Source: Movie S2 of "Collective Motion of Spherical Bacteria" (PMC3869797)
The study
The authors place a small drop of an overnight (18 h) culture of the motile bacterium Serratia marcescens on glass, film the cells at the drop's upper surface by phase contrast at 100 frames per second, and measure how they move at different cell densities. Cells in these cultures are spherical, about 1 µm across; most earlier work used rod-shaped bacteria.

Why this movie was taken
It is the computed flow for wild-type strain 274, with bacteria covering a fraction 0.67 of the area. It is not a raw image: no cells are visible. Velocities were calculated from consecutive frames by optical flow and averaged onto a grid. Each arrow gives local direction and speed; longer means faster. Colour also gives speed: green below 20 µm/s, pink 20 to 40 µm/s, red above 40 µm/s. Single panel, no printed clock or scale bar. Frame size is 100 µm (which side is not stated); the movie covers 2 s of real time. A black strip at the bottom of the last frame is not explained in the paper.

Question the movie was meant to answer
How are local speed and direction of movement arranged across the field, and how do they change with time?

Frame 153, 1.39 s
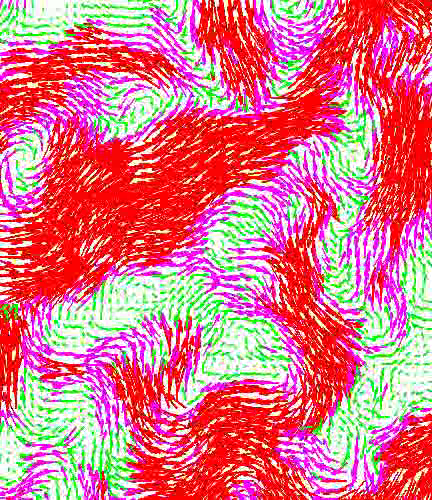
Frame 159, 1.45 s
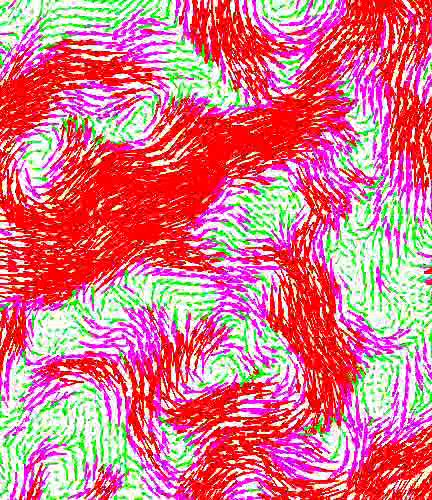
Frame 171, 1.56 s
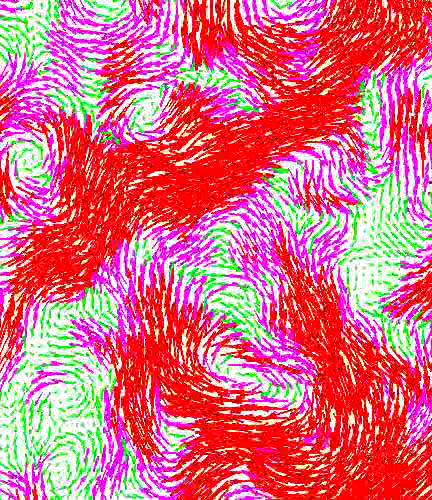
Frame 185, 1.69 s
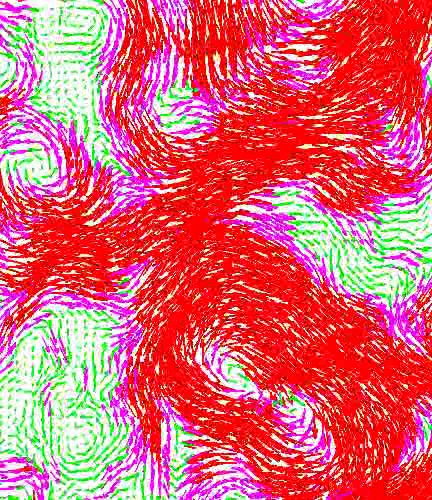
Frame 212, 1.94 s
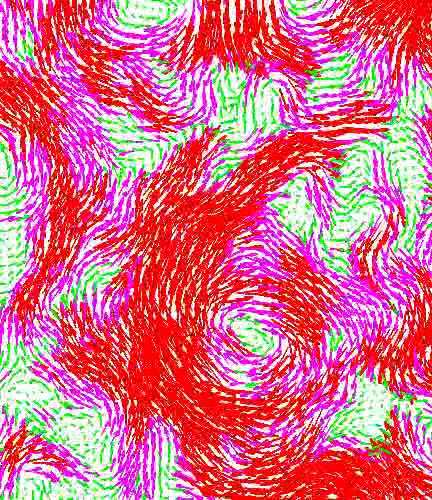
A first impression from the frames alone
One vortex grows from a small swirl to nearly half the field width without a clear size limit. Seen: from 1.42 to 1.45 s the vortex has a compact core with partial fast arcs. By 1.77 to 1.88 s concentric fast motion spans roughly 40 to 50 µm, clearly larger than the vortices at the start, and the core stays slow. Established: dense swimming bacteria are often described as having a preferred vortex size. Inference: this crowd may pass organised motion to larger scales, or the preferred size may be comparable to the field, so the frame cuts off the largest structures.

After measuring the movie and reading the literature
Big late swirl levels off in radius
Late in this two-second movie of a dense bacterial crowd one swirl becomes the widest and roundest of the film, but its rotation stops adding up at a radius near 18 µm in 11 of 13 frames measured and is no more than comparable to two earlier swirls, so the film does not show growth without a size limit.

What this movie cannot test comes first: it holds one such event in two seconds, so neither a size distribution nor transfer of energy between scales can be measured.

The reader saw a swirl in the lower centre grow until it filled nearly half the field, and asked whether this crowd of spherical bacteria lacks a preferred vortex size. Movie S2 contains only coloured arrows. I rebuilt the velocity field from them and checked it against Movie S3, which is the same event (r about 0.7-0.75). Grid counts suggest S2 is a crop, so lengths are uncertain by 20% or more.

The swirl is real. From 1.28 to 1.86 s its tangential speed about triples at 10-14 µm and doubles at 18-22 µm. It becomes the roundest wide swirl of the three large ones tracked: order in a 25 µm disc reaches 0.77, against at most 0.62 before 1.45 s. Part of the apparent growth is spin-up: a weak, loosely ordered rotation was already present at about 20 µm, and the arrows then crossed the 40 µm/s red cutoff.

A limit on its size is visible. In 11 of 13 sampled late frames, net rotation in S3 peaks at 18 µm radius and falls at 22 µm. Both earlier swirls reach larger S3 rotation (300 and 293 against 235), although in S2 the late one is about 5% above the early one.

Several results go the other way. The earlier swirls still gain rotation at 22 µm in 5 of 8 frames, so the levelling-off is shown for the late vortex only. S2 suggests the vortex is weakening by 2.0 s, but S3 does not. The lowest spectral bins and the red area are slightly highest at the end. Random flows with the measured spectrum match the 25 µm order in only 1-10% of sets and the 20 µm order in 2.5-45%, though that null is too short-ranged and the event was chosen afterwards.

Movie S1 also contains wide vortices: order above 0.7 at 16 µm radius in 58 of 79 sampled times.

The paper gives a whirl size of about 20 µm and short-lived vorticity, but follows no single vortex. Published bacterial turbulence has typical vortices of 40-50 µm and a roughly exponential size distribution, under which an occasional large swirl is expected. I infer an ordinary large fluctuation. What made the swirl form is untested.

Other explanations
1. Organised motion passing to ever larger scales. For: late 25 µm order 0.77 against 0.62; lowest two spectral bins 0.83 against at most 0.80. Against: that gain is small and not monotonic (0.72 at 0-0.25 s, 0.80, 0.65, 0.72, 0.76, 0.76, 0.78, 0.83); rotation levels off at 18 µm in 11 of 13 frames. Energy transfer itself was not measured. 0.08.
2. Preferred size comparable to the field, so the frame hides it. For: the two earlier swirls still gain rotation at 22 µm in 5 of 8 frames; the lower-right one is cut by the edge. Against: the late vortex levels off inside the frame and the paper's correlations approach zero by 50 µm. 0.12.
3. Colour-cutoff effect. For: speed rises across 40 µm/s while weak wide rotation already exists. Against: sign-free order at 14-26 µm also rises. A contributor; 0.07 alone.
4. Sign-reconstruction or codec error. Against: S3 needs no sign choice and shows the same circulation. 0.03.

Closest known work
Nearest: PMC11481389 (passages opened): E. coli turbulence, effective vortex size, vortex sizes well approximated by an exponential distribution, so occasional large vortices are expected; differs in rods, solid confinement and no single-event growth. 
PMC3869797 (source, opened): same data, average whirl size and lifetime only. 
PMC11929451 (passages opened): typical bacterial vortex size 40-50 µm; stable single vortex in a 44.6 µm radius well; differs in confinement. 
PMC5440851, PMC8463610: abstract openings only; related in kind. 
Left as new: only the time course of one vortex in this movie, which is not a new kind of result.

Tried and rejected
Extent from a tangential-alignment threshold ran to the search limit and did not separate vortices. First S3 circulation profiles had wrong registration (r about 0.36) or an offset bias; replaced by registered zero-mean profiles. The surrogate test in a check lacked a factor of i and gave meaningless p = 0; rerun in a check. My first draft said the vortex was fading by 2.0 s; dropped because S3 does not agree. Rotation sense not settled (axis convention). Checks use the uncorrected aspect and serve only for comparison within the movie.

